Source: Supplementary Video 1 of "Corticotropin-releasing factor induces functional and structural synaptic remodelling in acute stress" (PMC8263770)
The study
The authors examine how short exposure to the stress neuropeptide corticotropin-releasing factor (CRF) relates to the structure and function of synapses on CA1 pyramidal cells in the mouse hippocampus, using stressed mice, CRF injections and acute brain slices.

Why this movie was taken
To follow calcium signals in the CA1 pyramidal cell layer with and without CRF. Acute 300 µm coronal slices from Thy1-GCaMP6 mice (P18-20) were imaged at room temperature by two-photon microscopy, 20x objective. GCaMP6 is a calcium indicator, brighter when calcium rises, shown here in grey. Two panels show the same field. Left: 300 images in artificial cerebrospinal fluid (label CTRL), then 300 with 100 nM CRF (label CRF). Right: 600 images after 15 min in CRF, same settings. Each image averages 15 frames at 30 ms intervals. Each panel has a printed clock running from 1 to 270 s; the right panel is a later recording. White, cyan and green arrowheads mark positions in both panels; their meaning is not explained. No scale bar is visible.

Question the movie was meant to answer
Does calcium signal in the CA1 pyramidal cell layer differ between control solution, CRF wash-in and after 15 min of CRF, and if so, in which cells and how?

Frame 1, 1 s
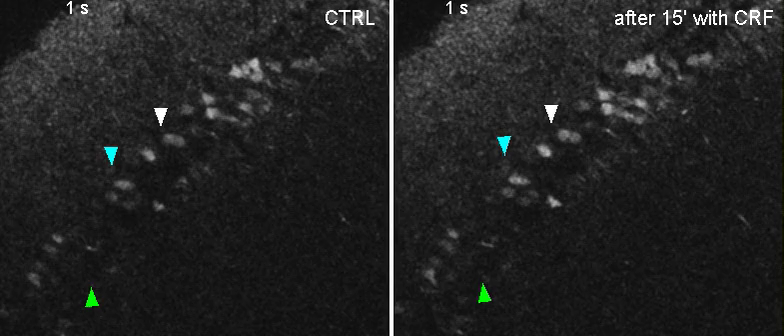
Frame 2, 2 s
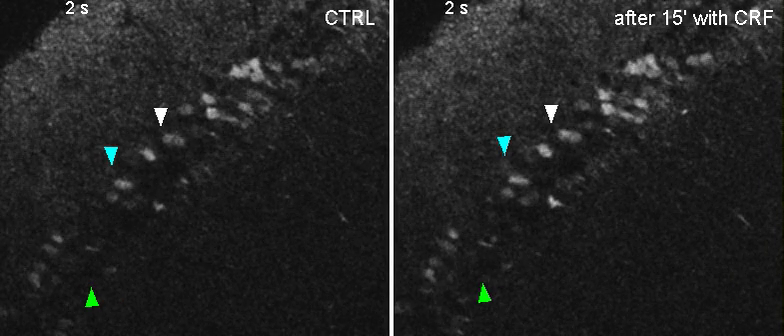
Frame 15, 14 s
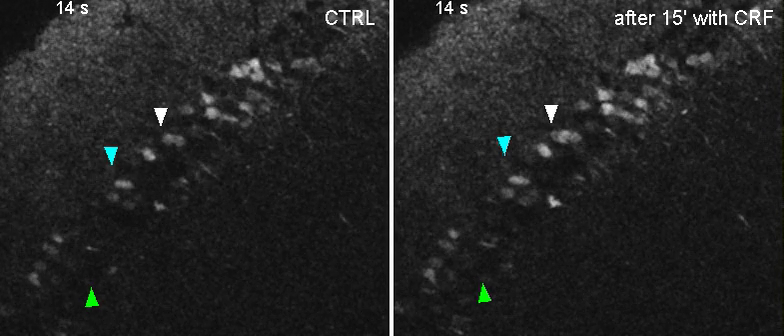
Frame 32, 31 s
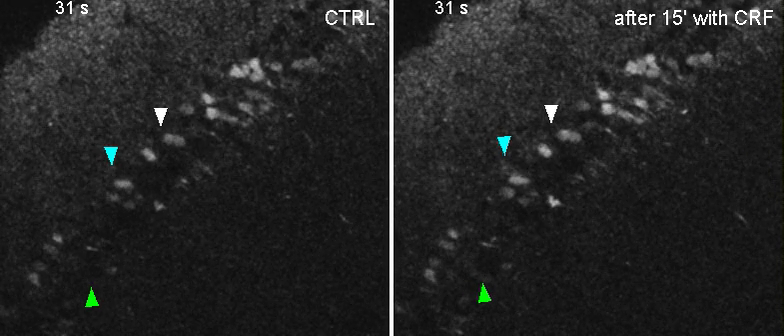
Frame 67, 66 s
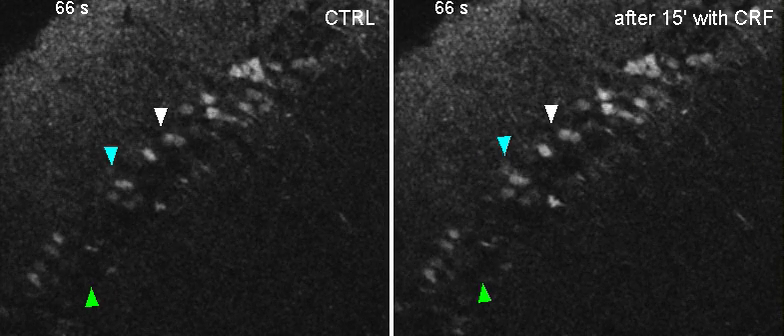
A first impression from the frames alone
A neuron silent through control and wash-in fires persistently after 15 min of CRF. Seen: no clear transient at this site in the whole 270 s of control plus wash-in, against about 20 rises in the 270 s later recording (for example 39, 109, 148, 163, 231 and 268 s). Inference: prolonged CRF moves some cells from silent to active, on a delay longer than the roughly 135 s of wash-in shown. Slow peptide penetration or slow kinase and channel changes downstream of CRFR1 could explain the delay. A slight depth change that brings this cell into view, or spontaneous drift, remains possible.

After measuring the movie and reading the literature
A silent hippocampal neuron turns active late
One marked neuron shows no calcium pulses during control and the first two minutes of the stress peptide CRF, but pulses 16 to 24 times in the 270-second film taken after 15 minutes of CRF; without a slice filmed for the same time without CRF, the cause is untested.

What is missing comes first. No slice was filmed for the same time without CRF, no receptor blocker was used in the calcium imaging shown, and onset falls in an unfilmed gap. CRF as cause, and the length of the delay, are untested. I also could not open Supplementary Figure 3, which plots this experiment.

The observation is real. After aligning the panels, the cyan-marked cell gives 0 events in 270 s of control plus wash-in and 16-24 in the later 270 s, depending on the detector. A copy of the late signal at 10-20% strength would have been noticed on the left. The events outline a ring-shaped soma, separate from its bright neighbour.

It is in the same place and close to the same depth. Tissue texture beside it matches between panels as well as each panel matches itself, and its resting pattern is already there on the left (r=0.95, against at most 0.28 at wrong positions). Against this, cells are about 9% brighter on the right, stratum radiatum matches less well, and the other two switching cells match less well than this one.

In a count of 133 candidate sites, 8 sites, belonging to 6 distinct structures, gain at least 3 events and none loses 3. Three of the six (cyan, green, and an unmarked one) start from zero; the other three were already active. Inverted traces give no site with 3 false events. So in this slice activity rose, partly by recruiting silent cells.

Evidence against a simple CRF reading: the white-arrow cell began firing at 109 s, before the CRF label at 135 s, and wash-in holds 12 events against 5 in control, too few to show an effect. Earlier work found no change in resting calcium after 20 min of CRH, although evoked calcium and excitability rose (PMC3715697). In favour, the paper's field responses grow during 15 min of CRF and miniature events rise by 20 min. CRF is the more likely cause (about 55%), with time-dependent slice change the main rival.

The authors marked this cell, claim enhanced activity, and by legend plot traces of marked cells before and after CRF. What I did not find stated is the silence through wash-in and the 3-of-6 recruitment. That is a small addition from one slice, and a reason to run the timed vehicle control.

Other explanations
1. Slice state changing with time (recovery, perfusion, repeated laser exposure), without CRF: about 30-35%. For: no vehicle control; white cell active before CRF; several cells rise together. Against: nothing in the movie; 0 of 133 sites falling fits both this and CRF.

2. Focus change: about 7% as main cause. For: field moved about 4 px between recordings; bright cells are a median 9% brighter (range 0.90-1.61); stratum radiatum matches less well (0.79 against 0.95-0.98); local texture match for the green and 197,142 cells is 0.90 and 0.87 against ceilings 0.97 and 1.00, so they are less secure than cyan. Against, for cyan: texture beside it at ceiling, resting pattern on the left r=0.95, 10-20% of the signal would be seen.

3. Bleed-through or neuropil: under 2% (separate ring-shaped soma, neighbour does not follow).

4. Chance silence of a bursting cell: under 3% (longest quiet run 13 s).

5. Overexcited, injured cell: about 5%. For: slices injure cells. Against: it returns to near its left baseline (38 vs 35.5).

Within the CRF account, slow peptide arrival and slow signalling cannot be separated.

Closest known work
PMC8263770 (source, opened): same movie and marked cell; claims enhanced activity and by legend plots before/after traces of marked cells.

Nearest other paper, PMC3715697 (opened): 125 nM CRH at room temperature raises CA1 population spikes through CRHR1 on glutamatergic neurons, slightly raises evoked spike frequency, and raises stimulus-evoked calcium influx to 231.7% of control; 20 min CRH did not change resting cytosolic calcium. It cites Aldenhoff 1983 and von Wolff 2011 for excitation and spread of activity (not opened). Same: CRF excites CA1. Differs: bulk dye, evoked signals, no spontaneous single-cell record.

PMC4844905 and PMC6043798: openings only; CRF changes CA1 oscillations and raises Purkinje cell firing.

LEFT AS NEW: only the description, in one slice, that 3 of 6 active structures were silent in control and wash-in.

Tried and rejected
- Focus change as main cause for cyan: tested, not supported locally; less firmly excluded for green and 197,142.
- Bleed-through: rejected. Lower sensitivity on the left: rejected by injection and by white-cell events. Global event: rejected by low correlations.
- First survey (106 spots, 15 up, 6 down) was noisy, included label text and missed the cyan cell; replaced by a check with masks and an inverted-trace control. Its "left only" spot (75,207) is slow and weak in neuropil and is not counted as an event site in a check.
- Wash-in effect: 5 control against 12 wash-in events over all sites, too few to claim.
- Two slow brightness shifts (289,115 and 284,80) occur on the left in both directions; not explained.
- Automatic detection of the label change failed in a check (returned frame 35); I use frame 137 = 135 s from the frame sheets.
- First registration script failed, rerun.

